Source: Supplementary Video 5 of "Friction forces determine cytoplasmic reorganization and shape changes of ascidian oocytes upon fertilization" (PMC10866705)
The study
The authors ask how the actin cortex, a thin contractile layer under the cell surface, and the material beneath it contribute to shape changes of the egg of the ascidian Phallusia mammillata around fertilization. They combine live imaging, drugs, laser cutting, pipette aspiration and theory.

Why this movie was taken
It tests the mechanics of the cortex before fertilization. One unfertilized, dechorionated oocyte was injected with Utrophin-Venus mRNA, which marks actin. A UV laser cuts the cortex at the animal pole, along a bright actin patch that the paper places at the meiotic spindle; a white line marks the cut site. Frames are maximum intensity projections of confocal sections, single panel, false-coloured: apparently blue/purple is low signal and orange/yellow high (no colour bar). The bright patch is near the top. The paper does not name the central round area. Labels read 'Pre-cut' and 'Post-cut' with a clock, apparently min:s, ending at 01:55. Interval 8.2 s; scale bar 30 µm.

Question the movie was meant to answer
Does the actin cortex change after a local cut at the animal pole, and if so where, how and for how long?

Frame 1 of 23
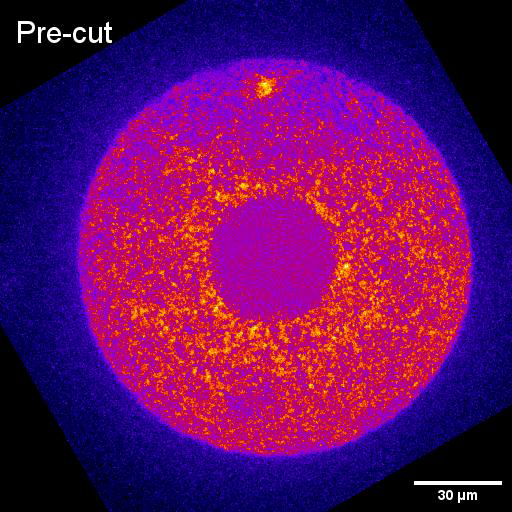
This is an unfertilized *Phallusia* egg, a single cell about 130 µm across, enclosed by a thin actin cortex. In ascidians generally, such eggs wait in metaphase of meiosis I with the spindle at the animal pole. Fertilization then triggers actomyosin contraction, which reshapes the egg and carries cortical and subcortical material toward the vegetal pole. Myosin pulling on crosslinked actin can put a cortex under tension. The laser cut asks whether that tension exists before sperm entry: a taut layer should recoil from the cut, while a slack one should barely move. Any later actin build-up would be a wound or signalling response rather than simple recoil.

For now the egg is intact and at rest. Its outline is nearly circular, with no contraction or bulge. Utrophin-Venus reports a compact actin patch at the animal pole, the site the paper assigns to the spindle, surrounded by a zone with sparser actin. Farther away, actin forms a dense punctate meshwork, probably including microvilli. The smooth central disc is probably not an organelle or a natural gap in the cortex: the projected sections may simply miss the cap of the egg there. One still image cannot reveal tension.

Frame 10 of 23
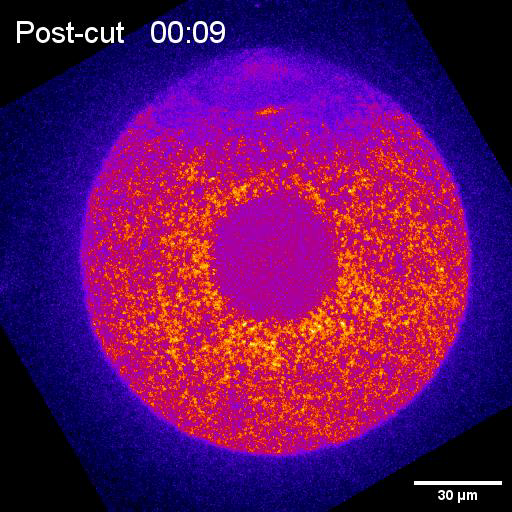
The cut indicates that the cortex was already under tension before any sperm arrived. Within 9 s of the laser, the actin layer has pulled back from the animal pole and opened a gap about three times wider than the roughly 18 µm cut. Its new edge runs nearly straight across the egg and carries a flattened actin streak about 9 µm vegetal of the old patch. The laser line crossed the patch, and the streak holds less than half of the patch's former signal, so it is probably the part left on the recoiling edge; the rest may have been destroyed or dispersed. The remaining meshwork brightens by roughly 7–10% at the equator and vegetally, reversing its slow fading before the cut and exceeding the rise in the central disc. The layer probably becomes denser as it shortens.

The exposed cap holds little Utrophin-Venus and bulges about 3 µm beyond the old outline, while the egg narrows by about 2 µm at its equator. Internal pressure, no longer contained there, is probably pushing cytoplasm into the weakened pole beneath a membrane that still appears to hold. Simple laser bleaching could dim actin but would not swell the pole. Myosin is the likely source of the tension, but this movie does not test it, and a fast contraction set off by the wound itself could add to the recoil. The haze at the cap's tip could be early actin reassembly or displaced material.

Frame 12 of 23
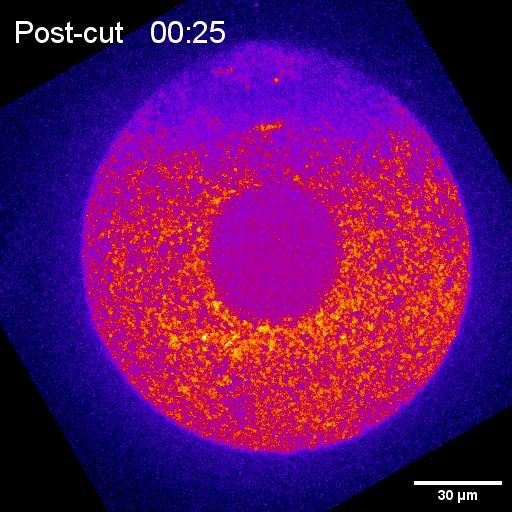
The cortex is still recoiling toward the vegetal side, but its tension is running down. The actin streak on its edge moves about 4 µm in the first 8 s of this interval and only about 1 µm in the next 8 s, after about 9 µm in the 9 s following the cut. This slowing is what a viscous, prestressed layer would show as its stored stress relaxes against drag from the cytoplasm. The streak stays compact, so it is probably being carried rather than rebuilt. The movement fades with distance: meshwork roughly 15–20 µm farther vegetally shifts by no more than about 1–2 µm, and the equatorial meshwork shows no consistent vegetal movement. The meshwork between the edge and the central disc also dims by about 13%, while the vegetal side hardly changes. That could be stretching or actin loss behind the edge, or a change in how much of this surface is imaged.

The weakened cap bulges about 2–2.5 µm farther, nearly all of it in the first 8 s, while the equator hardly changes, consistent with pressure still pushing cytoplasm into it. A few actin foci appear near its tip by 17 s and persist at 25 s, staying with the cap instead of following the retreating edge. They may be early wound-induced actin assembly or cortical fragments left behind. The gap itself has not begun to close.

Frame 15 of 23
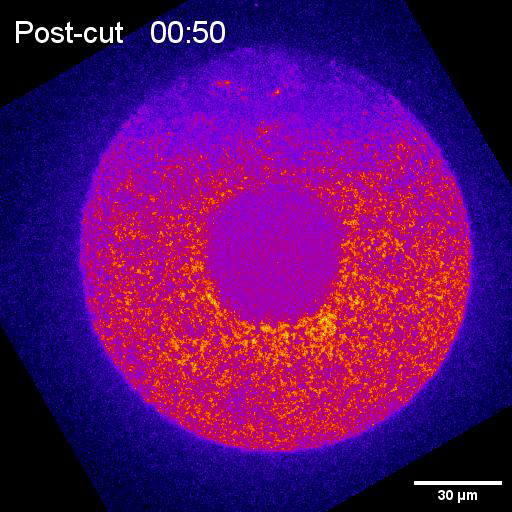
The cortical recoil has now largely run out. The actin streak moves only about 1 µm farther vegetally, mostly by 33 s, then stalls, so the stored tension has probably dissipated or is balanced by resistance from the cortex and cytoplasm. The streak also dims and breaks up after 33 s, losing about 60% of its signal by 50 s, while the neighbouring meshwork loses only about 1–5%. Bleaching therefore cannot explain it: its actin is probably disassembling or dispersing, though a move out of the imaged depth remains possible.

The exposed cap meanwhile reverses: its tip sinks about 2 µm while the vegetal pole barely shifts, so this is not simple drift of the egg. Its actin foci travel about 4 µm toward the stalled edge, narrowing the space between them. Falling internal pressure could let the bulge subside, or the cap surface could be regaining some tension; changing curvature may exaggerate the foci's movement. The foci do not spread or multiply, and the cap stays poor in Utrophin-Venus, so there is still no clear rebuilding of the cortex or actin ring closing the wound.

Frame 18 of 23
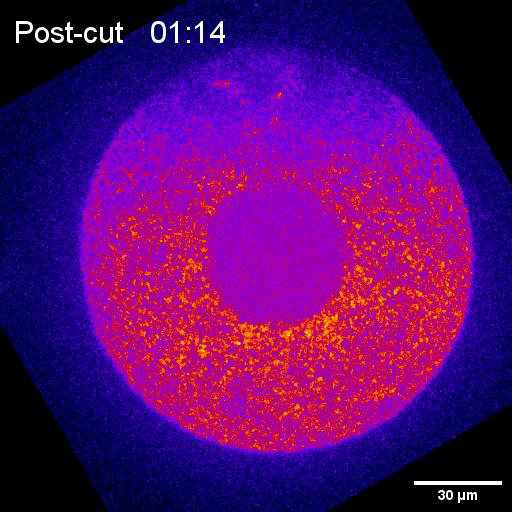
The egg has settled close to a new mechanical balance: from 50 to 74 s its cortex neither recoils noticeably further nor closes the gap. The outline is nearly unchanged, and a dense actin cluster in the vegetal-side meshwork moves less than about 1 µm, so most of the fast-relaxing stress has probably been spent. The cap shows no further lasting subsidence.

At the animal pole, one actin focus stays put while another moves about 1 µm toward the retracted edge. The original streak is now a few faint fragments, some lying between the edge and the cap foci. They could be its remnants spreading apart or small sites of new actin assembly; they form no continuous band. Utrophin-Venus also declines by about 4–7% in the meshwork, most on its animal-side flanks. The central disc, which shows no actin meshwork, fades by about 4% too, so bleaching probably accounts for much of this, with slow actin loss or a focus shift possible on the flanks. In *Xenopus* oocytes, an actin ring assembles around a wound and moves inward to close it (PMC9497110); no such ring is visible here.

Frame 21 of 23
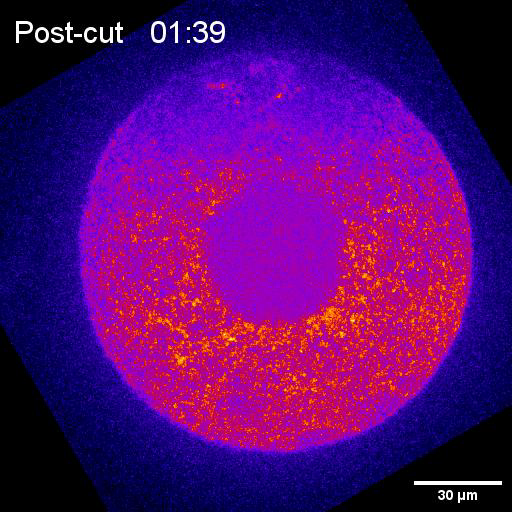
The egg stays near its new mechanical balance, with the gap neither widening clearly nor closing at 99 s. Its outline barely changes, and the longest-lived cap foci stay within about 1–3 µm of their earlier positions, so the cortex has not resumed its rapid recoil.

The actin network still rearranges locally. The last faint fragments between the edge and the cap foci disappear, while a weak Utrophin-Venus haze persists near the cap's tip and a small third focus, just vegetal of the two main ones, fades and then recovers by 99 s. This could be limited local assembly, but nothing spreads or joins into a ring. The animal-side meshwork becomes sparser, blurring the wound edge; local actin loss, bleaching or a focus shift could explain this. Several clusters just vegetal of the central disc shift together by about 1–2 µm toward the animal pole, whereas the animal-side meshwork stays put or moves up to about 1 µm vegetally. The two sides thus draw slightly together instead of flowing as one sheet toward the cut, so this is probably slow remodelling or a small tilt rather than healing.

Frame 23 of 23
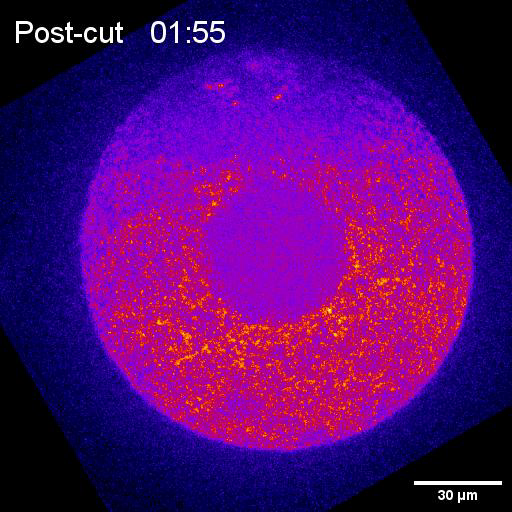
The egg has reached a mechanical standstill that lasts to the end of the recording: at 115 s the gap is still open, the outline is almost unchanged and the cap foci sit within about 1 µm of where they were. Nearly all the displacement came in the first half-minute, as expected if the cut released stored tension, and nothing has since pulled the edges back together.

Actin still remodels within this static layer. A dense cluster bordering the central disc on its vegetal side loses about a tenth of its signal and breaks up, against about 3% for the meshwork as a whole, so local turnover is likely, though focus shifts could contribute. The fine actin texture changes no faster than it did before the cut, so this looks like ordinary cortical turnover rather than a wound response. The meshwork continues to thin, mainly on one flank, without clear cortical flow. In the study's movie of a fertilized egg, contraction gathers cortical actin into a bright mass at the vegetal pole within about 80 s; here the vegetal signal only fades, so no such contraction has followed the cut.

At the cap's tip, the weak Utrophin-Venus haze persists but forms no continuous cortex or ring. Repair is therefore absent or too slow to see within two minutes; later healing remains possible.

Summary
The unfertilized egg is enclosed by a contractile actin cortex that appears to be under tension and helps contain its cytoplasm. Before the cut, the egg is nearly round, with a compact Utrophin-Venus patch at the animal pole. Within 9 s of a cut through that patch, the cortex retracts vegetally and opens an actin-poor cap. An actin streak, probably what remains of the patch, rides on the edge about 9 µm from the old position, while the rest of the meshwork brightens by roughly 7–10%, probably because it becomes denser. The streak has moved about 13–14 µm by 25 s and stalls around 33–50 s. Such a slowing recoil suggests a prestressed layer relaxing against viscous drag.

The cap bulges about 5–6 µm by 25 s, probably pushed out by internal pressure, then subsides partly by 50 s. From 50 to 115 s the cortical gap stays open. The streak breaks up, the animal-side meshwork thins, and a few foci and a weak haze persist in the cap, without forming a ring. Myosin is the likely source of the tension, but it was neither labelled nor inhibited here.

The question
Yes, the cortex changes after the cut; the movie answers clearly where and how, but only partly for how long. Frames 1, 10 and 12 show an opening far larger than the roughly 18 µm cut and a swollen pole, so local bleaching cannot explain it. The displacement is greatest at the edge and small or absent near the equator. Frame 15 shows the recoil stalling. Frames 15–23 show the gap persisting to 115 s without clear repair; whether it heals later is unknown. The simplest reading is that the cortex was under tension before fertilization. A contraction set off by the wound could add to the early movement, since the first image comes 9 s after the cut; but actin does not gather at the vegetal pole, as it does within about 80 s in the study's fertilization movie. This is one egg and one site: the movie gives no absolute tension, no comparison with other regions, and no test of myosin. Slow fading of the meshwork cannot be separated from bleaching or focus change.

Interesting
First, the actin streak dims and fragments after being carried away from the pole, far faster than the nearby meshwork fades, so bleaching is not the cause. In mouse oocytes, Ran-GTP from chromosomes near the cortex activates Cdc42 there, and Cdc42 inhibition in metaphase II removes the actin cap (PMC3690527); the streak here may similarly have lost its spindle signal. This is speculative, since laser damage or a move out of the imaged depth could also explain it. Imaging chromosomes and actin together would show whether they separate.

Second, the egg lengthens by about 4 µm along its animal–vegetal axis by 25 s while its equator narrows by about 2 µm. It then regains most of its length by 115 s, although the gap stays open, the equator stays slightly narrow and the pole remains about 3 µm beyond its old position. The membrane, subcortical material or remaining cortex may partly restore shape. I am moderately confident, although the central disc changes size even before the cut, so focus or egg shape along the optical axis also varies. Full-depth imaging and pipette aspiration of the cap could test this.

Third, actin foci stay in the cap but do not spread. They may be membrane-anchored remnants or stalled assembly sites; I cannot tell which. Photobleaching recovery, Arp2/3 or formin inhibition, and longer imaging would help.

